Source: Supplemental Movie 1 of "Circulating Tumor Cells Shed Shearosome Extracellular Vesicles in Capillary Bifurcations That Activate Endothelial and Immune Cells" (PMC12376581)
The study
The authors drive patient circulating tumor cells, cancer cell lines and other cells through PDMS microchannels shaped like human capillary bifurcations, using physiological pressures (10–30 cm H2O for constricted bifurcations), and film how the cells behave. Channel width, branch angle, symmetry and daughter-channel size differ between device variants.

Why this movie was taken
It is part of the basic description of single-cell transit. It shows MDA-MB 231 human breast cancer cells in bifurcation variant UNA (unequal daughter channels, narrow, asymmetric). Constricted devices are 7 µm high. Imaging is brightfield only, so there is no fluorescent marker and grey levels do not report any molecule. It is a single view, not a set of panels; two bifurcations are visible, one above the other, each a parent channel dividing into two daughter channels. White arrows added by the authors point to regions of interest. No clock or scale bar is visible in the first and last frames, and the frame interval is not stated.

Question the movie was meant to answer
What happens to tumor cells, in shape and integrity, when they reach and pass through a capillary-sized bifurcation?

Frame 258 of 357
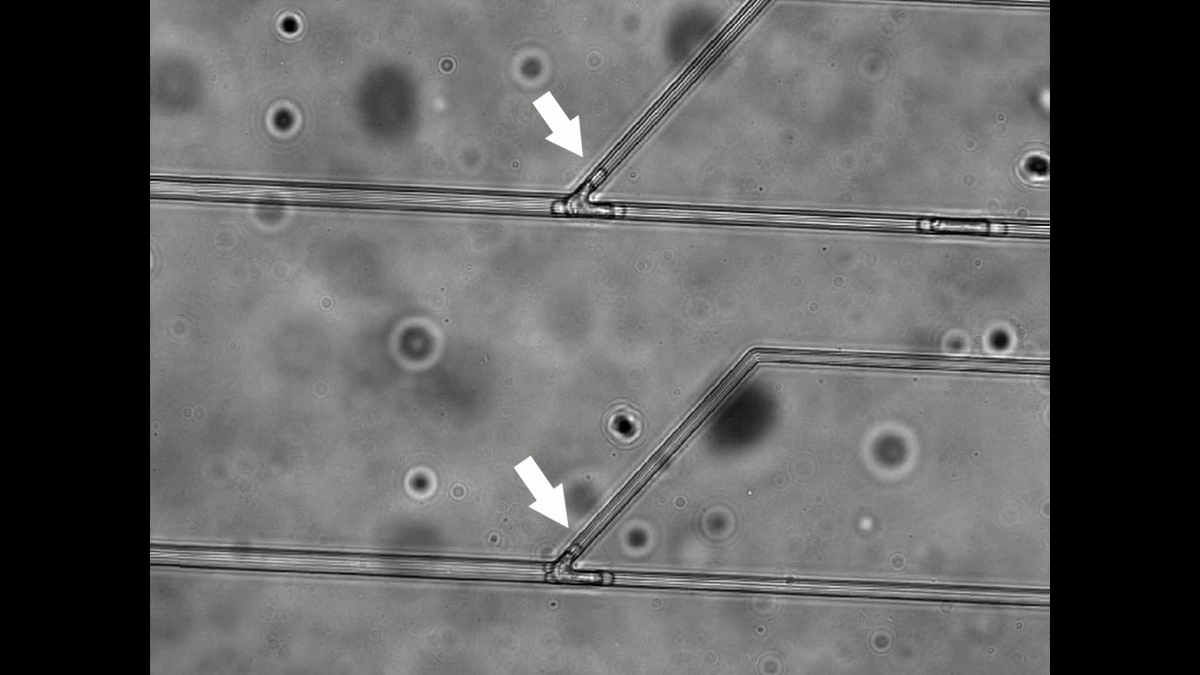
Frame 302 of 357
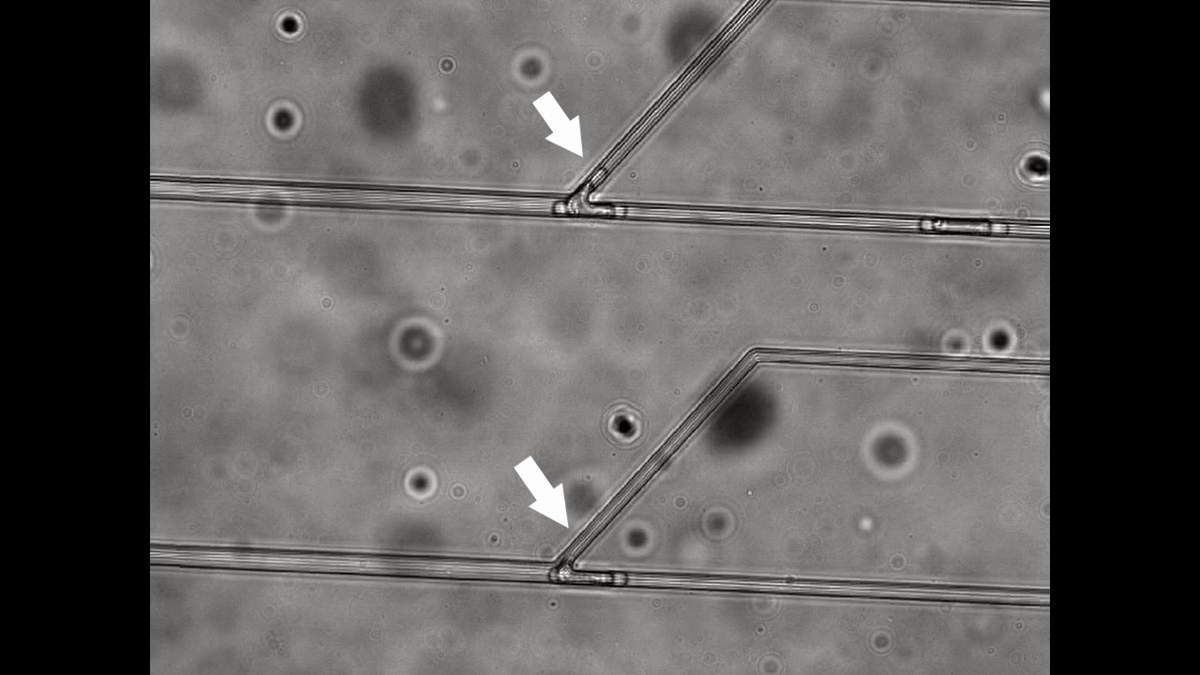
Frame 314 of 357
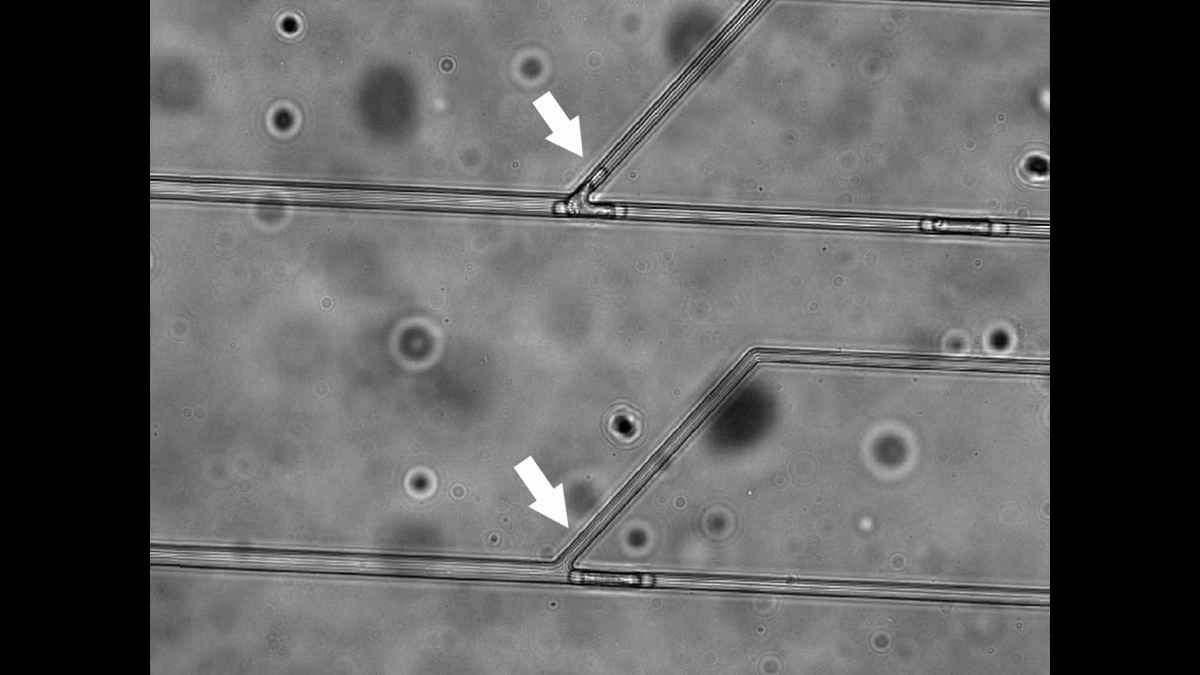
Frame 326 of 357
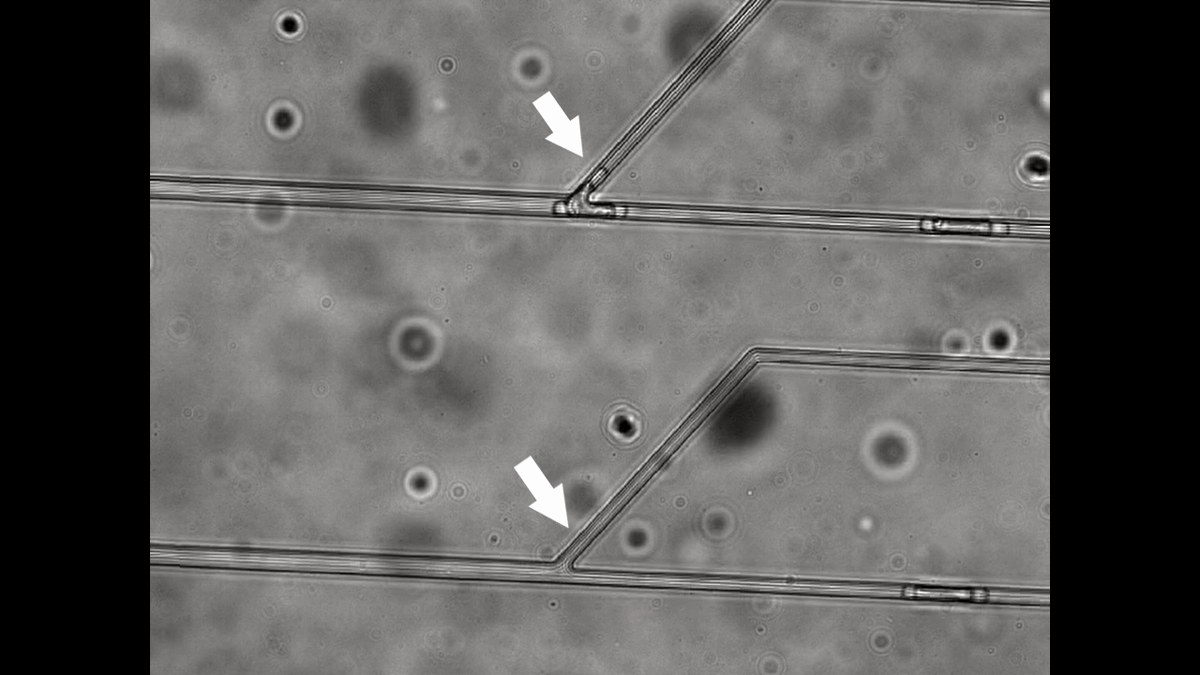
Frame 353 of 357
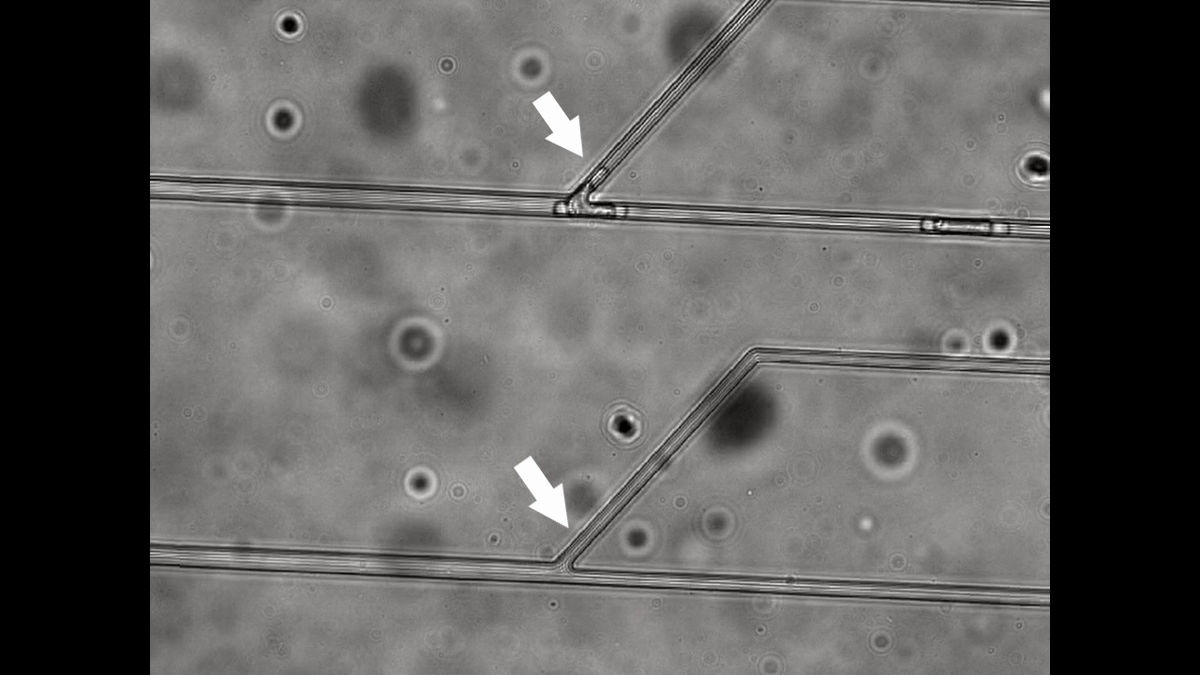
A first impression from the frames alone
A tumor cell straddling the fork loses a clear piece of itself into the narrow daughter, and its main body continues as one plug. Seen: the oblique arm carries a clear segment beyond a narrow granular waist. The arm is then cut back to a stub, and for one image (about 289-292) a short streak lies nearly two cell lengths along the same daughter. The straight tip and rear hardly move, and visible area drops by up to about a tenth. The body then leaves as a continuous plug with stable caps. Inference: the cell was partly fragmented by opposing pulls around the dividing wall and then resealed. The clear content suggests organelle-poor cytoplasm, so the fragment would probably lack a nucleus. This bears directly on cell integrity in capillary-sized forks, although brightfield cannot show membrane or content.

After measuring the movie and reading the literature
Squeezed tumor cell sheds a piece at fork
A breast cancer cell caught on a capillary-sized fork loses the clear tip of its arm into the narrow branch and then travels on as one plug, which is the shedding event this movie was published to show.

A tumor cell that reaches a fork narrower than itself is pushed into both branches at once. In the lower fork the fourth cell sits astride the dividing wall from frame 240. By frames 283-288 its oblique arm has stretched and carries a clear segment beyond a dark waist.

The next acquired image, repeated as frames 289-292, shows the loss. The arm end drops from 49 to 33 px, and a single streak lies about 182 px up the same daughter, at 27.5 against a background of 2.7. It is gone one image later. The attached area falls by 8-12% over four thresholds, and at three of them the streak has about the area that the cell lost. Against an earlier image the fall is 3-9%, so its size is uncertain. The straight tip advances by only 2 px and the rear not at all; drift is nil, and no other transient appears in either oblique lane. The body then leaves as one plug. The observation is confirmed, though the fragment was caught in one image of one cell.

Of the four cells in the movie, three lose a clear arm segment abruptly, and only the fourth is caught with its fragment; for the first and second, retraction stays possible. The third keeps its clear segment to the end.

The best explanation is shedding of a piece of cytoplasm. In Movie 2 the arm necks, a green piece without nuclear label shoots up the oblique daughter, and the nucleated body leaves by the other. Movie 4 shows a green-only piece detaching from a patient cell; Movie 3 shows only a sudden shortening of the arm. In Movie 6, the non-shedding example, the whole cell departs. That our fragment lacked a nucleus, that it was pulled apart by opposing flows, and that the body resealed are inferences. Movie 7 shows a cell that sheds and then lyses, so resealing cannot be taken for granted.

None of this is new. The legend of this movie says that it shows cells shedding large extracellular vesicles. The paper names the fragments shearosomes, shows the same sequence in Fig. 1C, and measures fragment size, volume loss and residence time. Its range of 3-61% volume loss includes the drop seen here, although projected area is only a rough guide to volume. The preprint and a later paper from the same group describe the same fragments. One small question remains: whether the cut falls at the edge of a pre-formed clear cap. Three cells fit, but the third cell and the intact straight caps show that a clear cap alone is not enough.

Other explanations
1) Arm retraction plus unrelated debris from upstream, about 0.03: the only transient in the oblique lanes falls in exactly the image in which the arm shortens, and area is lost, not moved to tip or rear. Retraction cannot be excluded for cells 1 and 2, where no fragment was caught. 2) Artefact of compression, repeated frames or drift, about 0.01: the streak lies inside the channel, is far above noise, drift is nil. 3) Local rupture with spilled content instead of a closed fragment, about 0.01-0.03: in Movie 7 lysis spreads and dims the label, while this cell stays compact and its area is stable afterwards; a short leak cannot be excluded.

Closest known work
PMC12376581 (source, opened): same movie, cells, device and event, with labels and statistics; nothing is left as new for the event itself. PMC11042361 (its preprint, opened at passages): same result, earlier. PMC13197843 (same group, 2026, opened at passages): reports shearosome formation during cluster transit through such forks; its subject is cluster dissociation. The source cites earlier in vivo shedding attributed to shear stress (its ref. 7), which I did not find or open. PMC6187458 (abstract only): droplet breakup at bifurcating channels, a cell-free analogue.

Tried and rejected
Median-background kymographs were unusable for the early lower fork and the upper fork because the channel pattern itself changed; replaced with a test against neighbouring images. That test found no fragment for cells 1 and 2, which counts against claiming shedding for them from this movie alone. The 12% area drop first measured holds at one threshold; the range over four is 8-12%, and smaller against image 278. The tip reading at image 240 (719 px) was an outlier and was not used. First crops of the upper fork missed the oblique arm and were retaken. No micrometres or seconds are given: the movie has no scale or clock.

